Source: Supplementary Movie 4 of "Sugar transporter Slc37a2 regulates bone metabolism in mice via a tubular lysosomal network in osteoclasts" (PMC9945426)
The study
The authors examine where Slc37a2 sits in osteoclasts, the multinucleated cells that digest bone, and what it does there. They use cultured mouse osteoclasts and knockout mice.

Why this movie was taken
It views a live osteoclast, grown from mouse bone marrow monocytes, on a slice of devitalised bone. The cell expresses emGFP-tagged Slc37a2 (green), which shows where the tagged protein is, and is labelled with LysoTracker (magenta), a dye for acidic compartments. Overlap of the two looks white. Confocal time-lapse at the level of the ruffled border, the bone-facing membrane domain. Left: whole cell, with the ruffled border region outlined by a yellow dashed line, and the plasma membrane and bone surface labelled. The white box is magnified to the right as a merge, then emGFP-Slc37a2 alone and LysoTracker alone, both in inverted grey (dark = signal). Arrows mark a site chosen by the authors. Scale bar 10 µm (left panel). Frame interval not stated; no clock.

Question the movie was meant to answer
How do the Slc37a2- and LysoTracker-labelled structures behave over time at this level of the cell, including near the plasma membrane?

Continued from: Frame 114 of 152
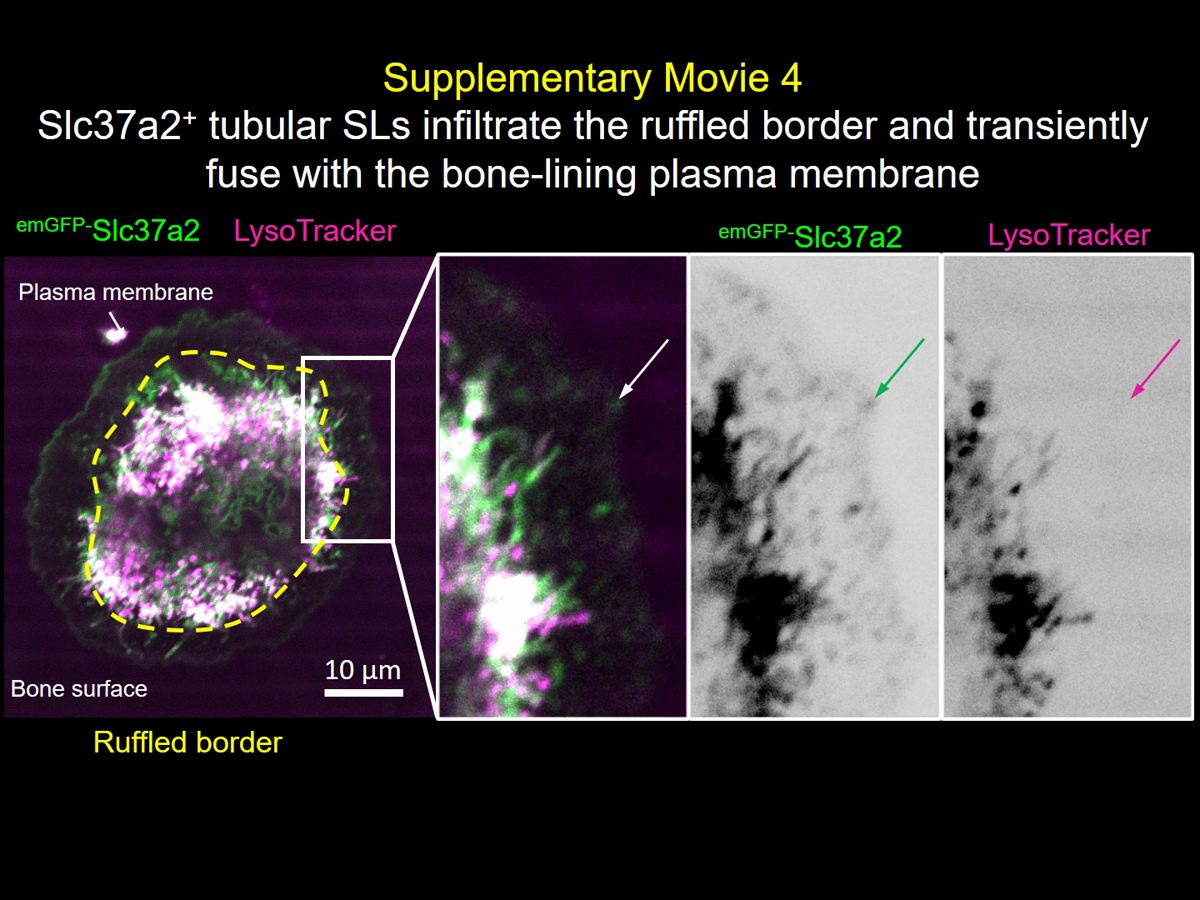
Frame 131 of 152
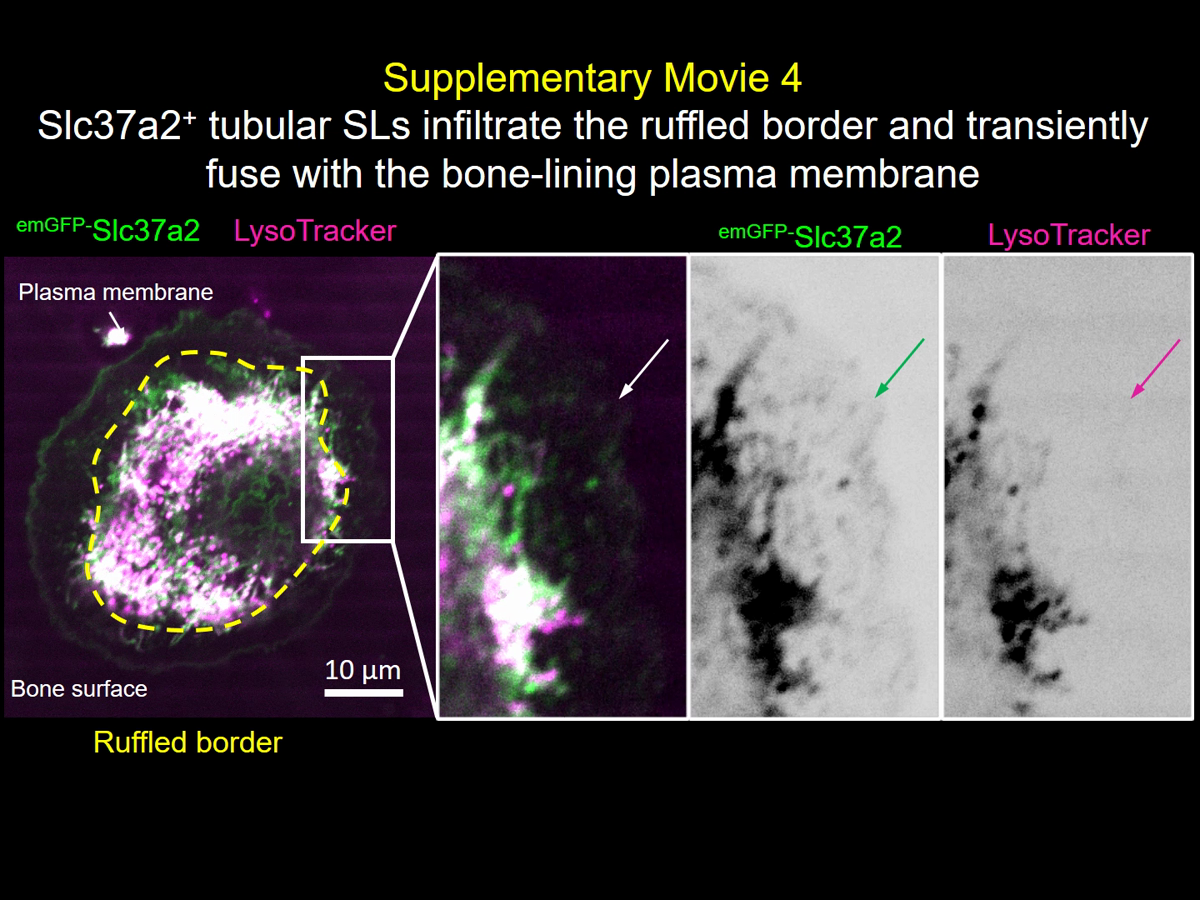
Outgrowth continues at a new site as the tubule that once faced the arrowed membrane collapses. As that Slc37a2-rich arm withdraws into looping tubules near the margin, a new tubule grows from an acidic mass farther along the margin, becoming obvious midway and extending roughly 3 µm beyond the bright mass. Slc37a2 runs toward its tip, while faint LysoTracker is clearest in the proximal part and strongest in bodies at its base, so its lumen is probably continuous with lysosomes there. It ends roughly 1.5 µm inside the patchy cell edge, so no contact is seen. Other thin tubules still cross the belt elsewhere around the cell, so outgrowth is distributed along the margin rather than moved from one place to another.

The dye-rich projection stalls, then shortens slightly without reaching the membrane. Outgrowth alone therefore does not ensure docking.

In the whole cell, acidic organelles fill the gap between the two main masses opposite the boxed region, making a more continuous crescent. Redistribution within the ruffled border, or organelles entering focus, could explain this. A Slc37a2 spot of similar brightness to the earlier one, and probably the same, has shifted about 1 µm along the edge but hardly deeper into the cell; inward transport and acidification are both unsupported.

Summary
In osteoclasts generally, secretory lysosomes supply acid and enzymes to the bone-facing membrane. Here, acidic, Slc37a2-bearing organelles behave as a changing network rather than as separate round vesicles. At frame 1 they are packed within the ruffled border, with a few short tubules at its margin. By frame 26 several tubules, carrying faint LysoTracker and dye-rich bulbs, extend into the organelle-poor belt. One reached the plasma membrane at the arrow by frame 43, stayed through about six successive images, and let go just before frame 59 with dye still inside. On the opposite side of the cell a beaded strand also appeared to join the membrane by frame 43, then lost and regained the bridge between its beads and had drawn back by frame 62. Near the arrow, outgrowth resumed by frame 79 with less dye relative to Slc37a2, stalled about 2–2.5 µm short at frame 98, and withdrew by frame 131, while another tubule grew about 3 µm from a different acidic mass. Curved, repeated paths suggest microtubule transport, which is unlabelled; lysosomal tubules elongate along microtubules in other cells (PMC11188082). The ruffled-border population also rearranges, from a broad mass to a crescent around a dye-poor centre at frame 131. No clock is shown. The recording holds about 48 distinct images and replays its opening from frame 134, so that apparent recovery is not biology. If images were 3.9 s apart, as in the companion movies, the arrowed contact lasted roughly 20–25 s.

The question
The movie answers this partly. It clearly shows Slc37a2-positive, LysoTracker-containing tubules extending, pausing, changing shape and retracting (frames 26, 62, 98, 131). It shows two apparent, reversible contacts with the plasma membrane, one at the arrow (frames 43–58) and one, seen only at lower magnification, opposite. It does not prove fusion, although the movie's title states it: dye in the arrowed tubule stayed about the same before, during and just after contact, no clear Slc37a2 transfer was resolved, and close docking looks the same. Persistent dye argues against full collapse into the surface, but not against a brief pore: in fibroblasts most lysosomes that fuse release only part of their content and keep their membrane proteins (PMC439782). Much LysoTracker stays in organelle bodies with little in thin tubules, so the labels overlap without matching exactly.

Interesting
First, the ruffled-border centre loses much of both labels, leaving looping Slc37a2-positive membranes with little dye (frames 98–131). Secretory lysosomes may have redistributed or discharged; the loops could also be endoplasmic reticulum, where SLC37A2 is reported in macrophages (PMC7232099). The change is clear; its cause is uncertain, since focus may drift. Volumetric imaging with a ratiometric pH probe, a cathepsin K reporter and a reticulum marker would test this.

Second, plasma-membrane Slc37a2 weakens and becomes patchy between frames 1 and 131, and a spot without appreciable dye formed near the edge. Endocytic retrieval is possible, but the spot barely moved inward; bleaching or focus could also explain the fading. My confidence is low to moderate. A surface-only tag or pH-sensitive Slc37a2 fusion, with dynamin inhibition, would help.

Third, a body bright for both labels appears just outside the cell edge, faint at frame 79 and growing to roughly 3 µm by frame 131. It could be a neighbouring cell's process or a released fragment coming into focus; no shedding from this cell is visible, so my confidence is low. A wider field with a membrane marker, or mosaic labelling of cells, would identify its source.

